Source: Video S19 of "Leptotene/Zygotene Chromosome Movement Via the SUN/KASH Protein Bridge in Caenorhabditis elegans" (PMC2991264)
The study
The authors film GFP-tagged SUN-1, an inner nuclear membrane protein, in germline nuclei of live, levamisole-immobilised adult hermaphrodites. They track its bright accumulations ("aggregates", regarded as chromosome-end attachment sites) in wild type and mutants.

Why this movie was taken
It is part of a test of SUN-1 phosphorylation. The only SUN-1 tagged here is SUN-1(S12E)::GFP, with serine 12 changed to glutamate, in worms whose own sun-1 gene is deleted (ok1282). Nuclei are from the proximal part of the transition zone (leptotene/zygotene); a companion movie shows the distal part. Grey signal is SUN-1(S12E)::GFP; chromatin is not labelled. The three side-by-side panels appear to be the caption's three enlarged, independent nuclei. Frames are maximum projections of optical sections 1 µm apart. The methods give one stack every 5 s for 15 min, but this file has 90 frames, so its exact interval is uncertain. No clock is visible. Scale bar 2 µm.

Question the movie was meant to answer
How do SUN-1 aggregates carrying the S12E change behave over time in proximal transition-zone nuclei?

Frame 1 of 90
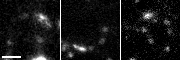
These germline nuclei are in leptotene/zygotene, when each chromosome must find its homologue, and SUN-1 links chromosomes to the force that moves them. SUN-1 spans the inner nuclear membrane and, as known from other work, binds the KASH protein ZYG-12 in the outer membrane. ZYG-12 recruits dynein, so cytoplasmic microtubule motors can pull on chromosome ends (pairing centres) attached inside. In wild type, SUN-1 gathers at these attachments, and the aggregates travel along the envelope, merging into patches and splitting again. Meiotic kinase signalling phosphorylates the SUN-1 N-terminus, including serine 12. Glutamate may mimic that phosphate permanently, and with no native SUN-1 present, the mutant protein must do all the work.

SUN-1(S12E) is already clustered in all three nuclei, so the substitution does not prevent aggregation. The first two each carry an elongated patch roughly 1.5–2 µm long, probably several attachments grouped together, plus fainter foci. The third has one dominant aggregate and several separate small ones. Some signal near the edges of the views may belong to neighbouring nuclei, and projection can overlay aggregates lying at different depths. A single frame cannot show whether the aggregates move, or whether the patches are forming, stable or dispersing.

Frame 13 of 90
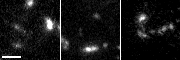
SUN-1(S12E) aggregates are mobile and exchange partners, so a permanent negative charge at serine 12 does not freeze them. In the second nucleus, the patch resolves into two linked lobes that persist over several frames. They close into one compact mass, then elongate again with two peaks. The first nucleus's patch stretches along the envelope, with fainter extensions, before contracting into a dense aggregate in much the same region. Both patches thus hold together while their parts shift, probably because dynein pulls the grouped attachments in changing directions through ZYG-12.

The third nucleus is more restless: its dominant aggregate shifts and changes shape, while smaller ones rearrange and end strung in a curved chain. Their changing spacing argues against whole-nucleus drift or rotation alone, although individual foci cannot be followed reliably and projection could align separate ones. The bright signal at the first nucleus's lower margin leaves view, consistent with a shifting neighbour.

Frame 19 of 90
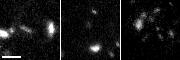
SUN-1(S12E) aggregates keep separating and regrouping, most clearly in the third nucleus. Its chain breaks first; then the dominant aggregate stretches into an arc about 2 µm long and, one frame later, contracts into a compact mass with several smaller foci scattered nearby. Stretching followed by partial break-up is what opposing pulls on grouped chromosome ends would probably produce, with whatever holds the attachments together giving way in places.

In the second nucleus, the two-lobed patch compacts in place while a small focus drifts away from it, so one part of the envelope moves as another holds its position. The first nucleus's main patch likewise stays put, but nearby faint foci join and then elongate.

The intense mass that sweeps in opposite that patch probably belongs to a neighbouring nucleus: it arrives from the margin within about two frames, without the resident patch dimming, and slides back toward the edge. New aggregation within this nucleus is less likely, but unlabelled nuclear boundaries leave it possible.

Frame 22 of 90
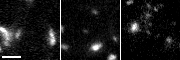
SUN-1(S12E) patches keep cycling between compact and stretched forms within single frames, so the mutant linkages hold attachments together loosely enough to be rearranged. In the first nucleus, the resident patch develops a second lobe, draws out into a narrow two-peaked strand, then stays elongated and dimmer. The mass that swept in opposite also gains a lobe, most likely by joining the nearby faint foci, then becomes an arc with a separate focus beside it. It has stayed at the margin rather than leaving. It lies about 5 µm from the resident patch, more than the roughly 3.5 µm between opposite envelope faces in a companion movie, so it probably belongs to a neighbour.

The second nucleus's patch lengthens and recompacts almost in place, probably under balanced or brief pulls. In the third, the dominant aggregate loses its trailing extension and condenses, while foci beside it string together and scatter; a more distant focus persists. This unequal behaviour within one envelope favours local forces over whole-nucleus rotation. Bright signals entering at the margins are probably neighbours.

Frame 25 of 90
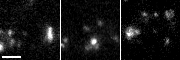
SUN-1(S12E) patches both break up and fuse over these few frames, so the mutant protein still allows grouped attachments to come apart and regroup. In the first nucleus's view, the mass that had swept in opposite the resident patch loses its arc: it splits into several peaks with a small focus alongside, shifts toward the margin, and leaves scattered faint foci and one bright mass at the edge. Part of it has probably dispersed and part moved out of view. The resident patch, still a strand, barely shifts and becomes more compact, so drift of the whole field cannot explain the loss.

The second nucleus's patch rounds up, then sheds fainter lobes on one side, while two small foci elsewhere draw closer together. The third does the reverse: a faint neighbouring focus appears to join its dominant aggregate, which broadens, as the nearby string resolves into separate foci. Such simultaneous splitting and joining probably reflects dynein pulling attachments in different directions, although projection could mimic some contacts.

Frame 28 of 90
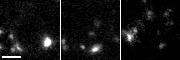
SUN-1(S12E) patches are now compacting as they travel, while smaller aggregates regroup around them. In the first nucleus's view, the long strand shortens in one frame, partly re-elongates, then rounds into a dense mass about 0.8 µm away. Its brightening probably reflects SUN-1 crowding together, or signals overlapping in projection, rather than new protein. Across from it, the dispersed faint foci gather into a small branched cluster, so that break-up was not final.

The second nucleus's patch stretches into a bar as its flanking lobes disappear, one probably drawn in and the other probably becoming the separate focus beside it. The bar then contracts. In the third, two neighbouring foci become one as another breaks into faint pieces, and the dominant aggregate spreads into three peaks before condensing.

Several aggregates shift in a similar direction, so nuclear rotation or drift may contribute, but distant foci move much less, and local rearrangement still requires differing pulls, probably from dynein.

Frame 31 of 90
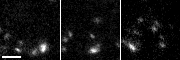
SUN-1(S12E) patches are now giving up parts as well as gathering them, so the compact state is temporary. In the first nucleus's view, the dense mass stays intact for two frames while drifting, then dims and shrinks as a fainter focus appears about 1 µm away. The mass has probably shed some attachments, though the focus could have entered from another part of the envelope. The branched cluster opposite separates and blurs, leaving one short, bright aggregate.

In the second nucleus, the focus beside the patch disappears as the patch broadens, so it may have merged, but it could also have moved to the foci on its other side. Another focus approaches the patch to about 1 µm, then backs away without joining, so proximity does not guarantee capture.

The third nucleus's dominant aggregate condenses, spreads, then stretches into a streak, while nearby foci form an arc and scatter. One distant focus barely moves, which again favours local pulling, probably by dynein.

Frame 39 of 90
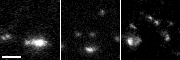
SUN-1(S12E) patches now appear to grow by drawing in neighbours in all three nuclei, so the modified protein still supports coalescence after break-up. In the first nucleus's view, the dense mass stays compact as foci gather on one side, first spaced out, then linked. Within two frames these are largely gone and the mass is much larger and brighter; it then stretches to roughly 2 µm with a fainter lobe trailing. Fusion probably contributes, but the total signal in this part of the view also rises by about 40%, more than the visible foci supply, so SUN-1 from another depth, from past the margin or from a neighbouring nucleus has probably come into the projection too.

In the third nucleus, a small focus closes on the dominant aggregate and probably joins, leaving a broader, two-lobed patch. Across the envelope, two foci come together and then part slightly, so contact does not always hold.

The second nucleus changes least: a weak focus beside its patch disappears as the patch lengthens, probably captured, while two other foci approach to about 1.4 µm without merging. Such uneven behaviour again suggests local pulling, probably by dynein.

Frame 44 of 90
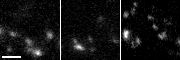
SUN-1(S12E) in the first nucleus's view now switches from coalescing to breaking up, so its large mass was a reversible grouping. It divides into two comparably bright masses; one frame later there are three, two of them about 2 µm apart. The most likely reading is that one mass split under opposing dynein pulls. The fragments draw closer, then one moves off while another dims with only a faint bridge to the third. Such clean separation also leaves room for the earlier brightening to have been partly overlap rather than true fusion.

The third nucleus's dominant aggregate comes apart more gradually: its fainter lobe ends about 1.4 µm from the bright one, while a neighbouring focus retreats. Nearby, two foci stay roughly 1 µm apart throughout, so not all attachments are pulled apart.

In the second nucleus, a focus first backs away from the patch. The patch then jumps about 1 µm toward that side and gains a lobe as the focus disappears, probably captured, leaving a weak focus behind.

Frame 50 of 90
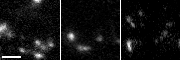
SUN-1(S12E) aggregates now move rapidly and split off parts of themselves. The second nucleus's patch compacts and sits almost still for several frames, then moves more than 1 µm, leaving a small focus behind. That focus and a neighbour end as a bar about 1.4 µm long, so attachments shed from one group probably join another. A distant focus crosses about 1.5 µm in one frame, then lingers near the others without clearly fusing. Pauses followed by sudden runs fit intermittent dynein pulling.

In the third nucleus, the pair that had held its spacing separates: one focus apparently joins a nearby cluster, which becomes a streak and then breaks into faint pieces. The dominant aggregate stays intact while travelling about 1.2 µm, as foci beside it fade, either captured or dispersed.

The first nucleus's fragments briefly regroup, then spread into at least four foci, so recapture is again temporary. Bright masses entering at the margins are probably neighbouring nuclei.

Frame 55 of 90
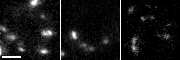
SUN-1(S12E) attachments move both together and alone. In the first nucleus's view, one focus travels about 2 µm away over four frames while the brightest nearby focus shifts little, so whole-nucleus rotation alone is unlikely. Two slower foci, still about 1.5 µm apart one frame earlier, are then replaced by a bright, two-peaked mass, probably newly joined, though projection could overlap them. The large mass entering from the margin grows a tail that becomes a separate aggregate, probably under pull from dynein. It moves inward, so I am less sure now that it belongs to a neighbour.

In the second nucleus, the bar separates into two foci, links briefly, parts to about 1.4 µm and closes again, while the patch beside it stays compact and captures neither.

The third nucleus's dominant aggregate stretches to roughly 2.5 µm, dims and splits into two peaks, then partly shortens. Nearby foci link, then separate within a frame, again suggesting weak, reversible connections.

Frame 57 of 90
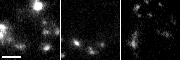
SUN-1(S12E) attachments keep forming short-lived links, and several recent joins come undone. In the first nucleus's view, the two-peaked mass that I read as newly joined separates into foci about 0.8 and then 1.2 µm apart, so it was either a fleeting contact or an overlap in projection. A second bright mass, entering at a different margin from the one that shed its tail, goes the other way: it moves about 0.5 µm inward, draws in a short tail and rounds up. Where the first mass had shed its tail, the foci fade or spread as a very bright mass appears at the margin; it could have captured some of them or could belong to a neighbour.

In the second nucleus, the two foci of the bar close into one, then begin to resolve again. The patch and the distant focus pause, then shift 0.6–0.8 µm in a similar direction, so some nuclear rotation is possible alongside dynein pulling.

The third nucleus's dominant aggregate does not complete its split: its two peaks become one streak, which then concentrates at one end. Two nearby foci approach from about 1.6 to 0.8 µm without merging.

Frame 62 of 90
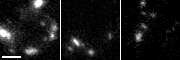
SUN-1(S12E) attachments again join and part within a few frames, with some groups moving while others hold. In the first nucleus's view, two foci about 0.9 µm apart give way to one very bright mass that lasts two frames, then separates into two again, so this was probably a brief capture, though overlap in projection would look similar. Nearby, a focus that had barely shifted disappears as a bar forms over 1 µm away beside a string of faint foci. A rapid dynein-driven run into that string is the likely cause. The bar persists, while the mass at the opposite side stays near its place.

The second nucleus's patch also holds its position as faint foci briefly string it to the former bar. That link mostly fades, leaving a compact focus, while the distant focus retreats from it to about 2.6 µm.

In the third, the dominant aggregate shortens and condenses, and a focus from the neighbouring cluster appears to approach within roughly 1.2 µm without fusing. A weaker cluster disperses.

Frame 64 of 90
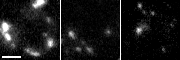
SUN-1(S12E) attachments regroup on one part of the envelope while coming apart on another. In the first nucleus's view, the pair of foci that had just separated becomes a single elongated mass, then rounds up about 0.8 µm away, so it is probably a recaptured group, although overlap could still contribute. The bright mass opposite divides in one frame into two, about 1.4 µm apart, which then draw back to about 1.1 µm with a bridge between them. Whatever joins them probably stretches and recoils when dynein's pull changes.

In the second nucleus, the patch moves about 0.9 µm one way while its faint neighbour travels a similar distance in a different direction, toward the compact focus. Local pulling explains this, but a rotating nucleus could too if the two lie on opposite faces.

In the third, the approaching focus reaches the dominant aggregate and becomes a diffuse extension of it, so that approach probably ended in capture. A separate focus appears where only faint signal lay, while the more distant foci hardly move.

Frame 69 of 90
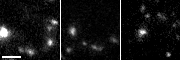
SUN-1(S12E) aggregates again hand attachments back and forth. The third nucleus shows it best: the diffuse extension I read as captured detaches from the dominant aggregate, so that capture was brief at most. It becomes a separate focus about 1.8 µm away, then seems to join another in an elongated cluster, while the dominant aggregate stays compact.

In the second nucleus, the former bar spreads and moves about 0.8 µm one way and the weak focus moves about 1 µm the other, although a marginal signal could be mistaken for it. The small focus between them barely shifts. Opposing local pulls, probably from dynein, explain this better than simple rotation. The patch stretches, then recompacts nearby.

In the first nucleus's view, the bridged pair closes, reopens to about 1.4 µm and ends as one mass, suggesting a reversible link, though overlap could mimic it. Opposite, an aggregate broadens, fragments, then a compact focus re-forms near its starting place.

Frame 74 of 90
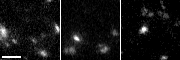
SUN-1(S12E) aggregates still make long runs and rapid regroupings this late in the movie, so the modified protein sustains movement as well as starting it. In the first nucleus's view, the bright margin mass gives way in one frame to a large mass about 1.7 µm away and a small focus near the old site. The mass probably ran and left an attachment behind. Two frames later the displaced mass is gone and a streak about 2 µm long lies back near the start, either a return or a different aggregate entering.

In the second nucleus, the small focus links with the former bar into a three-peaked string, which gathers into one cluster, probably by capture. Its patch stretches, then recompacts about 0.8 µm away, as if pulled out and recoiling toward one end.

The third nucleus's dominant aggregate barely moves and stays compact, while foci across from it fade, string together and separate. Such unequal motion again favours local pulling, probably by dynein.

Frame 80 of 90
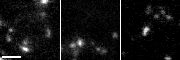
SUN-1(S12E) attachments make another sustained run, most clearly in the first nucleus's view. A bright mass that had barely moved travels about 2 µm along the envelope over three frames, including a single-frame step of about 1 µm, and gains a faint lobe. The aggregate entering from one margin comes about 1 µm inward and then retreats as this run begins, so opposing pulls, probably from dynein, fit better than drift, although these two and an inner focus turn the same way round and a partial rotation could look alike. The last step is different: most aggregates shift about 0.7 µm the same way as the opposite margin mass disappears, so nuclear movement probably contributes, and that mass may simply have left view.

In the second nucleus, the cluster beside the patch stretches into a string toward it, and a lobe then appears about 0.8 µm from the patch's peak, probably a capture in progress. The cluster on the other side resolves into two foci, then partly blurs together again.

The third nucleus's dominant aggregate elongates into two lobes almost in place, while its fainter foci only loosely regroup, so motion remains uneven between nuclei.

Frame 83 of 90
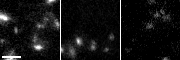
SUN-1(S12E) attachments loosen in the second and third nuclei while the first nucleus is largely carried along. In the first nucleus's view, the bright mass pauses as a focus appears about 2 µm away, possibly its former lobe pulled free. The mass and several other aggregates then shift about 1.1–1.5 µm the same way in one frame, while an intense mass enters at the trailing side. Rotation or displacement of the nucleus explains that step better than separate dynein runs.

In the second nucleus, the capture I read as in progress did not hold: the lobe draws away to roughly 1.25 µm and is replaced by a diffuse cluster as the patch stays compact. On the other side, linked foci part to about 1.4 µm, probably under diverging pulls.

The third nucleus's dominant aggregate rounds up and dims, then abruptly becomes diffuse, while its neighbours blur but fade less. Its attachments may be dispersing, but movement out of focus would look similar.

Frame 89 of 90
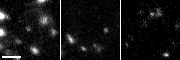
Displacement now carries SUN-1(S12E) attachments together in all three nuclei while some still rearrange. In the first nucleus's view, most aggregates shift about 1.5 µm one way in a single frame, pause, then return about 1 µm together, and the margin mass leaves and re-enters. This reversal supports my reading of the earlier common step as displacement or rocking. Faint foci still change from a string into a rounder cluster, probably by local pulling. A second bright mass at the margin may be a neighbour.

In the second nucleus, the patch, the flanking cluster and another focus shift about 0.8 µm together in the same frame as the first nucleus's large step, keeping their spacing. The distant focus moves differently: it separates from a nearby focus, from roughly 1.4 to 2.6 µm, then comes partly back, which suggests added dynein pull.

One frame later the third nucleus steps about 0.9 µm too. That brings fully into view a compact margin aggregate that had slipped to the edge earlier, so it has not newly formed. The faint foci gather loosely, but no bright patch re-forms among them, so dispersal and loss of focus both remain possible. Similar timing would fit a shared cause such as body movement, if the panels were filmed together. Mobility and regrouping thus persist to nearly the movie's end.

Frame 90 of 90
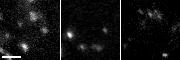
SUN-1(S12E) attachments in the first nucleus's view make one last common step: five aggregates move about 1.0–1.3 µm the same way with their spacing nearly unchanged, and both bright margin masses leave on that side. Rotation should carry opposite faces of the envelope differently, so displacement of the nucleus, or of the surrounding germline, now looks likelier. The masses' exit therefore says little about dispersal or which nucleus they belong to.

In the second nucleus, the patch contracts from a bar into a compact, brighter aggregate while its neighbours barely shift, probably a local recoil or regrouping. The flanking cluster lengthens slightly. The third nucleus's faint foci form a loose string without rebuilding a bright patch, and the compact margin aggregate hardly moves.

Across the movie, serine 12 modified to glutamate permits movement, grouping and splitting, with no lasting arrest visible. Whether speed or patch lifetime is normal needs wild-type measurements, and drift must be removed first.

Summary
In leptotene/zygotene nuclei, SUN-1 in the inner nuclear membrane gathers where chromosome ends attach. Other work shows that it connects through ZYG-12 to dynein, which moves these ends as homologues are sought, and that serine 12 is phosphorylated only on SUN-1 in aggregates, depending on the kinase PLK-2 (PMC3591285). SUN-1(S12E) is already clustered in all three nuclei at frame 1 and keeps rearranging to frame 90, about 7.5 min if frames are 5 s apart.

Patches stretch and recompact (frames 13–28), apparently coalesce (frame 39), divide (frame 44) and make sudden runs (frames 50, 74, 80). Many joins soon come undone (frames 55–64), so grouping looks reversible, although projection can mimic contact and probably added to the brightening at frame 39. The second nucleus keeps one prominent patch while fainter neighbours regroup around it. The third nucleus's dominant aggregate dims from about frame 81 and becomes diffuse at frame 83, through dispersal or loss of focus. From frames 80 to 90, common displacement contributes much of the first nucleus's movement, and the other two each make one such step (frames 86, 87). Uneven motion among aggregates elsewhere favours local pulling, probably by dynein, which is not labelled here.

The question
The movie answers this largely. SUN-1(S12E) aggregates in these proximal transition-zone nuclei move, and appear to join and split, without lasting arrest. Frames 28, 44, 55, 69 and 80 show this best; frame 90 shows aggregates still present and, in the second nucleus, a patch recompacting. With native SUN-1 absent, a permanent negative charge at serine 12 is therefore compatible with clustering and mobility.

Companion movies put this in scale. With drift removed, the aggregate pattern 16 frames later correlates only 0.43–0.48 with itself here, much as for wild-type SUN-1::GFP (0.41–0.60), whereas SUN-1(G311V) foci hardly rearrange (0.82–0.89). This assumes equal frame intervals. Gross mobility thus looks near normal, but three nuclei each cannot show whether speed, patch size or lifetime is exactly so.

The companion caption calls this transition zone prolonged. The movie alone cannot show that movement outlasts its normal stage, nor that S12E is the cause: later single-copy S12E lines had milder defects, and the stronger extension in earlier lines was attributed to reduced SUN-1 (PMC3591285).

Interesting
1. One prominent patch in the second nucleus outlasts most contacts with fainter foci (frames 1–90). It may hold more attachments or bind them more tightly. Confidence is high for persistence, low for the cause. Label pairing-centre proteins such as HIM-8 and the ZIMs alongside SUN-1, and track in 3D.

2. Foci sometimes stop about 1–1.4 µm apart, or separate and draw back with a bridge between them (frames 31, 39, 64, 69). Attachments may be elastically tethered, perhaps through chromatin or shared microtubules. Confidence is very low: about 1.0–1.3 µm is also the typical spacing between neighbouring foci here and in wild type, and projection can create bridges. Image faster in 3D with chromosome-end labels, then perturb microtubules or synapsis proteins and measure recoil.

3. The first nucleus's aggregates step together by about 0.7–1.5 µm, once clearly reversing (frames 80–90). The second and third nuclei step about 0.8–0.9 µm in a similar direction at frames 86 and 87. Nuclei may be jostled by the germline, cytoskeletal forces or residual body movement; whole-nucleus rotation has been reported absent in worms (PMC6823321). Confidence is high for common shifts, low for their source. Label nuclear pores and gonad landmarks, compare neighbouring nuclei, and reduce dynein activity.

